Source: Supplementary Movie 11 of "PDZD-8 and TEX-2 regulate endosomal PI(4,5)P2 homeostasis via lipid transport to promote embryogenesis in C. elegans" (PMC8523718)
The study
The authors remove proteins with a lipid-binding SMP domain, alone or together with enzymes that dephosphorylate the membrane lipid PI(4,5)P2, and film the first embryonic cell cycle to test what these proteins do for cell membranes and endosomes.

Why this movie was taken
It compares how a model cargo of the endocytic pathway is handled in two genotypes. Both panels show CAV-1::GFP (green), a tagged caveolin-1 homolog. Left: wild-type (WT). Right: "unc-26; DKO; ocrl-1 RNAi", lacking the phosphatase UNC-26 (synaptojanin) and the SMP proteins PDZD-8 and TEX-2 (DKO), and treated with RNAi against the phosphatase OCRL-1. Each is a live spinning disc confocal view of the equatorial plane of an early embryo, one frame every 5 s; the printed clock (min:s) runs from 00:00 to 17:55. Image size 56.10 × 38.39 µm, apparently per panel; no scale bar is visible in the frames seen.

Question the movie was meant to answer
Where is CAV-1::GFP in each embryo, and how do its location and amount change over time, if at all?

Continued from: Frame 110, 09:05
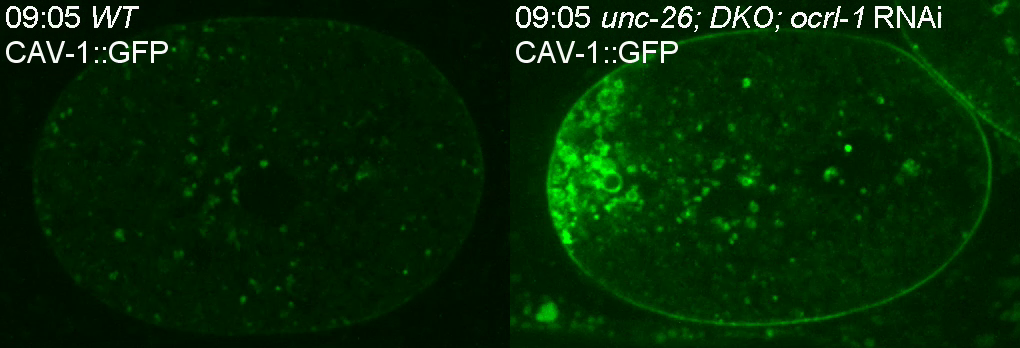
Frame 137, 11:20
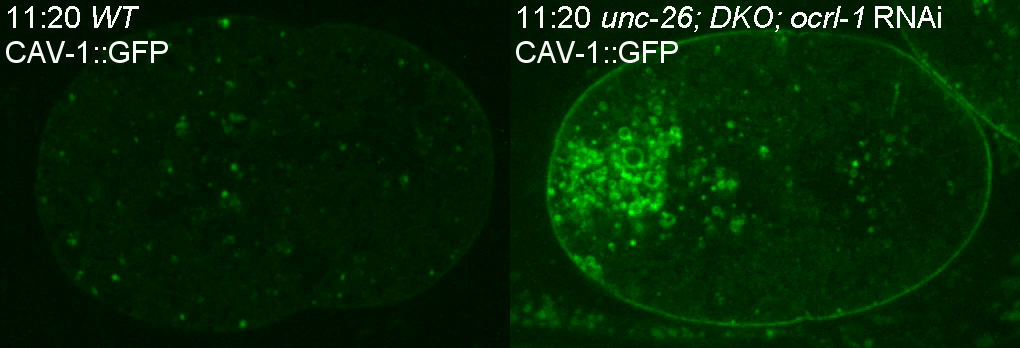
The depleted embryo draws its enlarged CAV-1 compartments off the anterior cortex and repacks them, so the fraying at 09:05 was relocation rather than lasting dispersal. Between 09:30 and 10:35 an inner clump separates from a polar remnant and its edge advances about 3 µm. It then stops, while the flanking cortex empties and the gap largely fills by 11:20. Dynein pulling along mitotic aster microtubules probably gathers them, perhaps helped by cytoplasmic flow, and the abrupt inner edge suggests a barrier at the aster or crowding. Two adjoining rings stay separate from 10:35 to 11:00, and a ring about 2 µm wide persists from 11:00 without a visible fusion producing it.

Small vesicle groups flanking the label-free centre move apart, from about 12 to 16 µm, possibly following the poles of an elongating spindle. Plasma-membrane CAV-1 persists.

The wild-type zygote loses its distinct nuclear clearing, lengthens slightly and by 11:20 starts furrowing posterior of mid-embryo, probably asymmetric cytokinesis. Its weak CAV-1 stays in dispersed puncta and barely marks the furrow.

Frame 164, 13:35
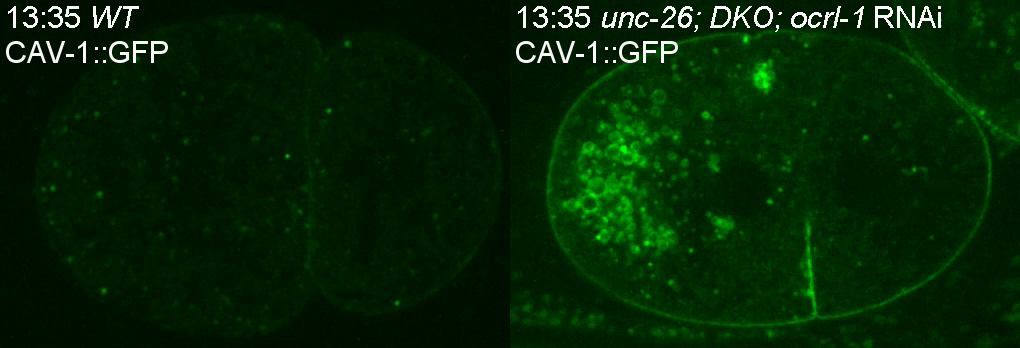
Both zygotes are now in cytokinesis, and the depleted embryo brings CAV-1 into its new cleavage membrane. Its furrow nicks the lower cortex by 12:05 and reaches about 10–11 µm inward by 13:35, a third of the embryo's width, with little matching ingression opposite. One-sided furrowing also occurs in normal worm zygotes, so this need not be a defect. The bright furrow probably reflects retained surface CAV-1, doubled where two membranes abut.

A small vesicle cluster slides about 17 µm along the lower cortex toward the furrow between 11:20 and 12:50, about 11 µm/min, probably carried by cortical flow feeding the contractile ring. From about 13:20 its vesicles turn inward and climb the furrow's anterior face. On the opposite side, vesicles come off the cortex from 12:55 and condense into a bright group just inside it by 13:25. The main anterior mass leaves the polar cortex and loosens after about 12:50, exposing separate rings up to about 2 µm without visible fusion. Two label-free areas flank the division plane, probably re-forming nuclei.

The wild-type zygote partitions in this plane by about 12:55, into a larger anterior and smaller posterior cell, confirming asymmetric division. Its new membrane is only faintly labelled, and its remaining puncta are small and dim.

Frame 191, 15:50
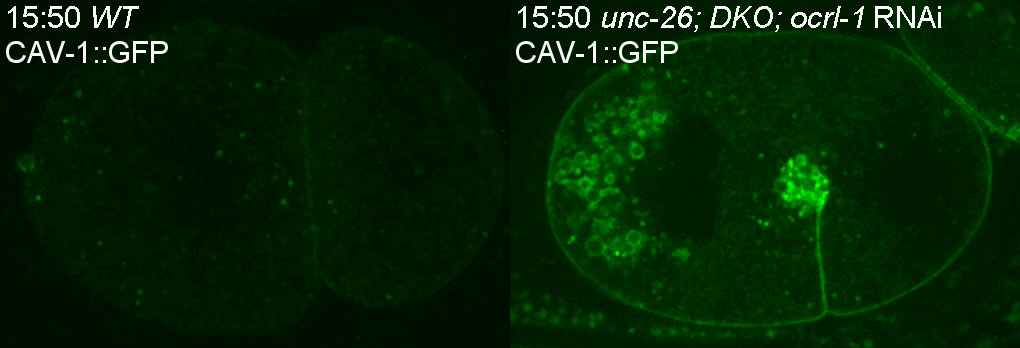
The depleted embryo's cytokinesis slows and stops short. Its furrow, which covered about 10 µm by 13:35 at nearly 7 µm/min, gains only another 4–5 µm at about 2–3 µm/min and halts near 15 µm, half the embryo's width, by about 15:25. No membrane completes the plane above it, whereas the wild type sealed within about 100 s of furrow onset. One-sidedness alone was not telling, but this arrest suggests a real defect, perhaps because misregulated PI(4,5)P2 disturbs contractile-ring function. The ring could still be closing out of plane.

The CAV-1 vesicles on the furrow's anterior face climb from near its base almost to its tip by 14:55. The group from the opposite cortex meanwhile sweeps inward past the anterior nucleus, fading in and out of focus, and approaches the tip at roughly 5–6 µm/min. By 15:50 a compact 5–6 µm mass of unmerged rings caps the tip, probably assembled from both sources and possibly drawn there by ring-directed flow.

The anterior label-free zone widens into a transverse oval about 13 µm long, probably the nucleus with its separating centrosomes. It excludes the enlarged compartments, leaving them in an anterior crescent. Surface CAV-1 persists.

The wild-type cells retain only sparse, dim puncta, plus a small patch appearing at the anterior tip, possibly a polar body.

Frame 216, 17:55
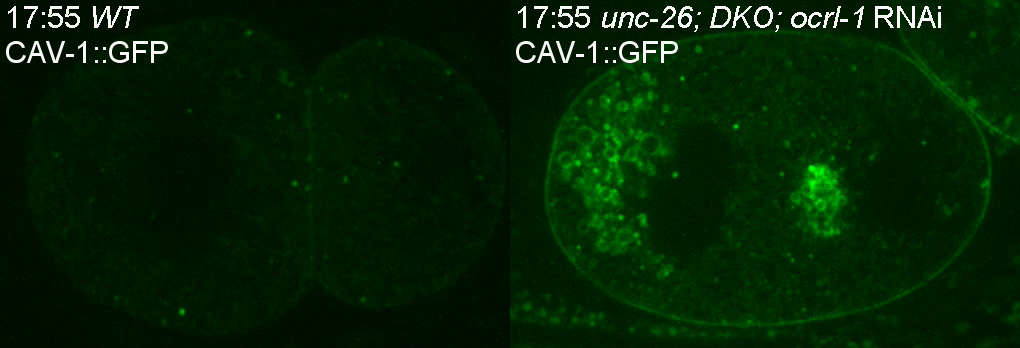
The depleted embryo fails cytokinesis in this plane: its furrow collapses. At 15:50 about 12 µm of membrane sheet still shows below the vesicle mass capping its tip. The sheet thickens locally by 16:10, separates from the mass and shortens to roughly 6 µm by 16:30 and 3–4 µm by 16:50. By 17:15 only small CAV-1 bodies remain at its base, and the cortex then smooths. Hidden closure is now less likely. Faulty PI(4,5)P2 control probably prevents stable ring–membrane attachment or abscission, leaving label-free nuclear areas in what looks like shared cytoplasm.

The central CAV-1 mass stays put without the furrow, so that membrane does not hold it; residual midzone microtubules might. It dwindles by 16:15–16:30 and is large again by 17:00, probably a focus shift. Its rings, like those of the looser anterior crescent, remain distinct, and surface CAV-1 persists, though dimmer.

The wild-type cells stay separate with sparse, dim puncta, whose brightest members keep about a sixth of their starting brightness while the diffuse signal keeps about a third. After depletion, the compartments have dimmed no more than the diffuse signal around them, so CAV-1 becomes scarce in wild type but persists in stalled compartments and at the surface.

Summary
A worm zygote normally takes CAV-1 from its surface into endosomes and degrades it (PMC5682282), and endosome maturation requires PI(4,5)P2 removal. The wild-type zygote has internalized most CAV-1 by 00:00. Its small endosomes disperse through pseudocleavage (about 02:05–04:35), and by 05:30–07:35 they have dimmed faster than the diffuse signal. After division (about 11:20–12:55), only sparse puncta remain.

The depleted embryo keeps CAV-1 on its plasma membrane and in clustered, ring-shaped compartments, probably stalled endosomes. From about 02:35 to 04:35, possible anterior cortical flow carries these clusters poleward at up to about 13 µm/min. They form a compact cap by 07:35, where rings touch without visible fusion. Pronuclei still migrate, meet and turn steadily as a pair from about 03:00, and small vesicles gather at their flanks, so microtubule transport probably works. The cap frays at 09:05 and its compartments regroup off the cortex by 11:20. A furrow begins by 12:05, slows, halts about halfway across near 15:25, and regresses between about 16:10 and 17:15, leaving an anterior crescent and a central vesicle mass.

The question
In wild type, CAV-1::GFP lies mainly in small cytoplasmic and subcortical puncta, with a faint membrane signal. The puncta become scarce: by 17:55 the brightest keep about a sixth of their starting brightness, while the diffuse signal keeps about a third. In the depleted embryo, CAV-1 stays on the plasma membrane and on enlarged rings. These relocate to the anterior (03:45, 07:35) and remain abundant at 17:55, having dimmed no more than the diffuse signal.

The movie answers clearly for location and relative persistence in these two embryos, but only partly for mechanism. Bleaching, focus and early saturation affect brightness. The membrane signal fades roughly in step with the diffuse signal in both embryos, so surface retrieval itself was not filmed and wild-type uptake largely preceded filming. Without endosomal markers or single-gene controls for CAV-1, the movie cannot separate failed retrieval, recycling and degradation, or assign gene roles.

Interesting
1. The enlarged compartments converge on the anterior cortex (02:35–07:35), while small vesicles remain elsewhere. Cortical flow may sort stalled endosomes by size or tethering, biasing their inheritance. The movement is certain; flow as its cause is only plausible, because most movement follows pronuclear meeting, when pseudocleavage relaxes in embryos of Supplementary Movie 7. Supplementary Movie 4 shows PI(4,5)P2-marked vesicles gathering anteriorly in the same genotype, with myosin NMY-2 among them, so their own actomyosin could contribute. Film CAV-1 with NMY-2, and block flow with *nmy-2* or *ect-2* RNAi.

2. The depleted embryo's furrow regresses and CAV-1 vesicles remain massed near its former tip (15:50–17:55). PI(4,5)P2 misregulation may weaken ring anchoring, or the vesicles may obstruct closure. Regression is clear here and recurs in Supplementary Movie 4, where the embryo lacking only the phosphatases divides; the cause is uncertain. That second embryo shows no comparable vesicle mass at the furrow tip in the frames compared, which weakens obstruction. Take z-stacks of many embryos with PI(4,5)P2, anillin and myosin markers, and restore PDZD-8 or TEX-2.

3. The depleted cortex stays smooth, without the deep pseudocleavage fold seen in wild type, although clusters still move anteriorly. Excess surface lipid or altered tension might uncouple flow from folding. Confidence is low: this is one embryo, it lies beside labelled tissue so its mounting may differ, and the phosphatase-only embryo of Supplementary Movie 4 also lacks a deep fold in the frames compared. Compare identically mounted, stage-matched embryos for myosin flow and cortical tension by laser ablation.

